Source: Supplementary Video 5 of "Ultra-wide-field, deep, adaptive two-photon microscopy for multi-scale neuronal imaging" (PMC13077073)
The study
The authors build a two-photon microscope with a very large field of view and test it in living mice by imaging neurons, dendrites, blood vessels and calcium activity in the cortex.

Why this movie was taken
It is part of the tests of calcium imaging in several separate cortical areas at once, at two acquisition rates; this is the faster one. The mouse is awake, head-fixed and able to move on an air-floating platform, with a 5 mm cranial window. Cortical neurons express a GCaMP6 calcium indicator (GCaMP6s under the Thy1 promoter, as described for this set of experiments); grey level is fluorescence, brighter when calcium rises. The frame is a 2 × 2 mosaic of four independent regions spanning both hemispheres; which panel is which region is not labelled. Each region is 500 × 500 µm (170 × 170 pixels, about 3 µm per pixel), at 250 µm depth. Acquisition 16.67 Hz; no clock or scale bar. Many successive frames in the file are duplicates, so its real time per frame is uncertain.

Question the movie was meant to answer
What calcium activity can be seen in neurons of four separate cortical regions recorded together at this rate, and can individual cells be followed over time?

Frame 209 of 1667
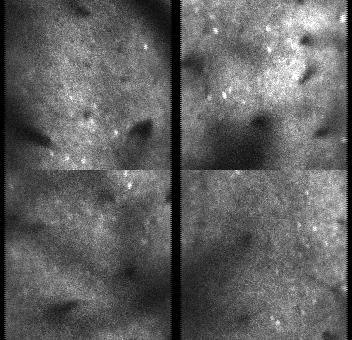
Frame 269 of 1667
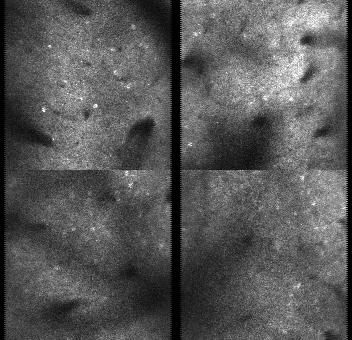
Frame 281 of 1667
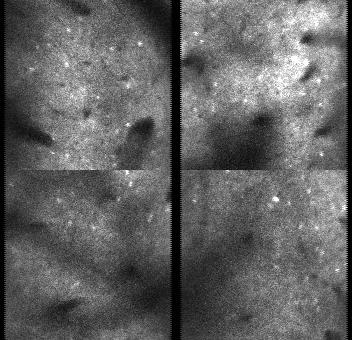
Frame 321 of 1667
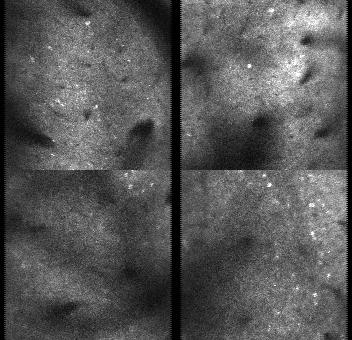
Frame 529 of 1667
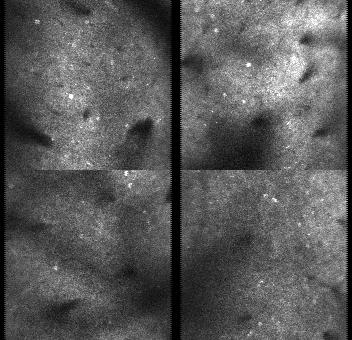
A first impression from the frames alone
The lower-left region may lead only when a surge begins from quiet, not when it restarts after a lull. The notes measure the lower-left neuropil ahead or highest at all three starts from quiet (about 208, 1129, 1438). After the brief lulls inside active periods it has no clear lead: level with the upper-right at 281, upper-right and both lower regions together at 1147, all regions within a few frames at 1477. Inference: entry from quiet may start or be amplified in one territory, while a restart finds all circuits already primed. The notes did not separate these two kinds of onset. There are only three of each, and the many duplicate frames limit timing.

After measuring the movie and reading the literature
No special lead region for surges from quiet
One of four imaged patches of mouse cortex is early-weighted in most shared activity surges, but there is no sound evidence that this happens only when a surge starts from quiet, and the movie is sampled too coarsely to show which patch fires first.

What cannot be tested comes first. The kept frames are about 1 s apart (inferred by matching surges to Fig. 4f), no movement or pupil trace exists for this movie, and there are three starts and three restarts. True firing order is out of reach.

Most of the time the four patches flicker with sparse local activity. Three times they light up together, at about file frames 208-320, 1129-1175 and 1438-1575. In the first elevated frame the lower-left neuropil is highest at 3 of 3 starts (14.7, 24.6, 11.9%). At restarts it is tied at 277, second at 1147 and marginally ahead at 1477. Its excess over the others is 6-15% against 1-3%, the most extreme split of six events, so p = 0.05, the smallest value possible. The raw description is therefore partly right.

Brighter is not earlier. Scaled to each region's own peak, the contrast is lost (p 0.15-0.45). Half-rise times put the lower-left ahead by only 0.01-0.17 kept frame at starts, and by 0.17 at the 1477 restart, though not at 277 or 1147. Active-cell counts show no lower-left lead at any of the three starts. The 'quiet' before each start also contains smaller shared events.

Video 4, the same sites at the slower rate, does not repeat the contrast. The lower-left is brightest first at 4 of 5 large onsets, with its largest normalised lead about 17 s after earlier activity, and at 255, after about 65 s of lower activity, upper-right is brightest. Preceding gap does not predict the lead over 15 onsets.

Something smaller does seem real. The lower-left response is front-loaded: its activity centroid is earlier than upper-right's in 10 of 11 surges or segments, earliest of four in 8 of 11, and so at starts and restarts alike. One-frame lag asymmetry agrees in both movies for upper-right and lower-right, but not for upper-left in Video 5. The test was post hoc. Simultaneous onsets would reproduce the 3 of 3 in only 10-12% of simulations, which also favours some early bias. Between surges the upper regions slightly lead instead.

So the interpretation, a lead specific to entry from quiet, is not supported. One site in one mouse tends to be early-weighted in shared surges; why is untested, and a focus or gain contribution is not excluded. The paper reports no onset order. Broad activation at locomotion start is known (PMC10120783); that these surges are locomotion is inferred.

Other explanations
1. LL leads only from quiet, restarts being primed (about 6%). For: raw amplitude in Video 5, and half-rise order at 277 and 1147. Against: normalised rise, 1477, Video 4 (255, 387), cell counts, unclean quiet.
2. No early LL bias at all, only amplitude and noise (about 14%). For: simulated chance 10-12%, 5 of 16 normalised firsts. Against: centroid 8 of 11 and lag asymmetry in two movies.
3. Movement or focus artefact as the main cause (about 5%). Onset-frame shifts mostly under 0.5 px; bright tissue gains more counts than dark vessel. Against my reading: dark areas rise by a comparable percentage, so an out-of-focus or gain component is not excluded, and z-motion is untested.
4. Sequential scanning of regions within a frame: inferred, at most about 60 ms; cannot make a one-frame lead, could bias sub-frame order.
5. Different behaviour at each onset: cannot be run, no behaviour trace. Rivals 4 and 5 may add to any of the above and are not given separate odds.

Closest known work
Nearest opened: PMC10120783 (passages), widefield calcium imaging of spontaneous and motorised locomotion. Same: cortex-wide activation at starting that declines in steady walk, and a widespread ramp before spontaneous starts. Differs: behaviour recorded, many onsets; no one posterior patch leading only from quiet in passages read.
PMC10997332 (opened, passages): locomotion onsets activate dorsal cortex; asks about visuomotor coupling and cell type.
PMC11136495 (opened, passages): two-photon mesoscope in spontaneous behaviour, walk- and whisk-aligned populations; no such comparison in passages read.
PMC13313688 (abstract opening only): retrosplenial cortex first in a contextual whisker task; different question.
Left as new: nothing established. A front-loaded response at one site in one mouse is the only residue.

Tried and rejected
Half-rise fits with noise resampling; raw, normalised, noise-scaled and session-scaled leads with four baselines; active-cell counts and lagged correlation; gap-length test over both movies; Video 4; centroid and lag-asymmetry tests. Only amplitude-type measures separated starts from restarts, at the 3 v 3 floor. Not done: unkept file frames; Video 6 (other, deeper sites).

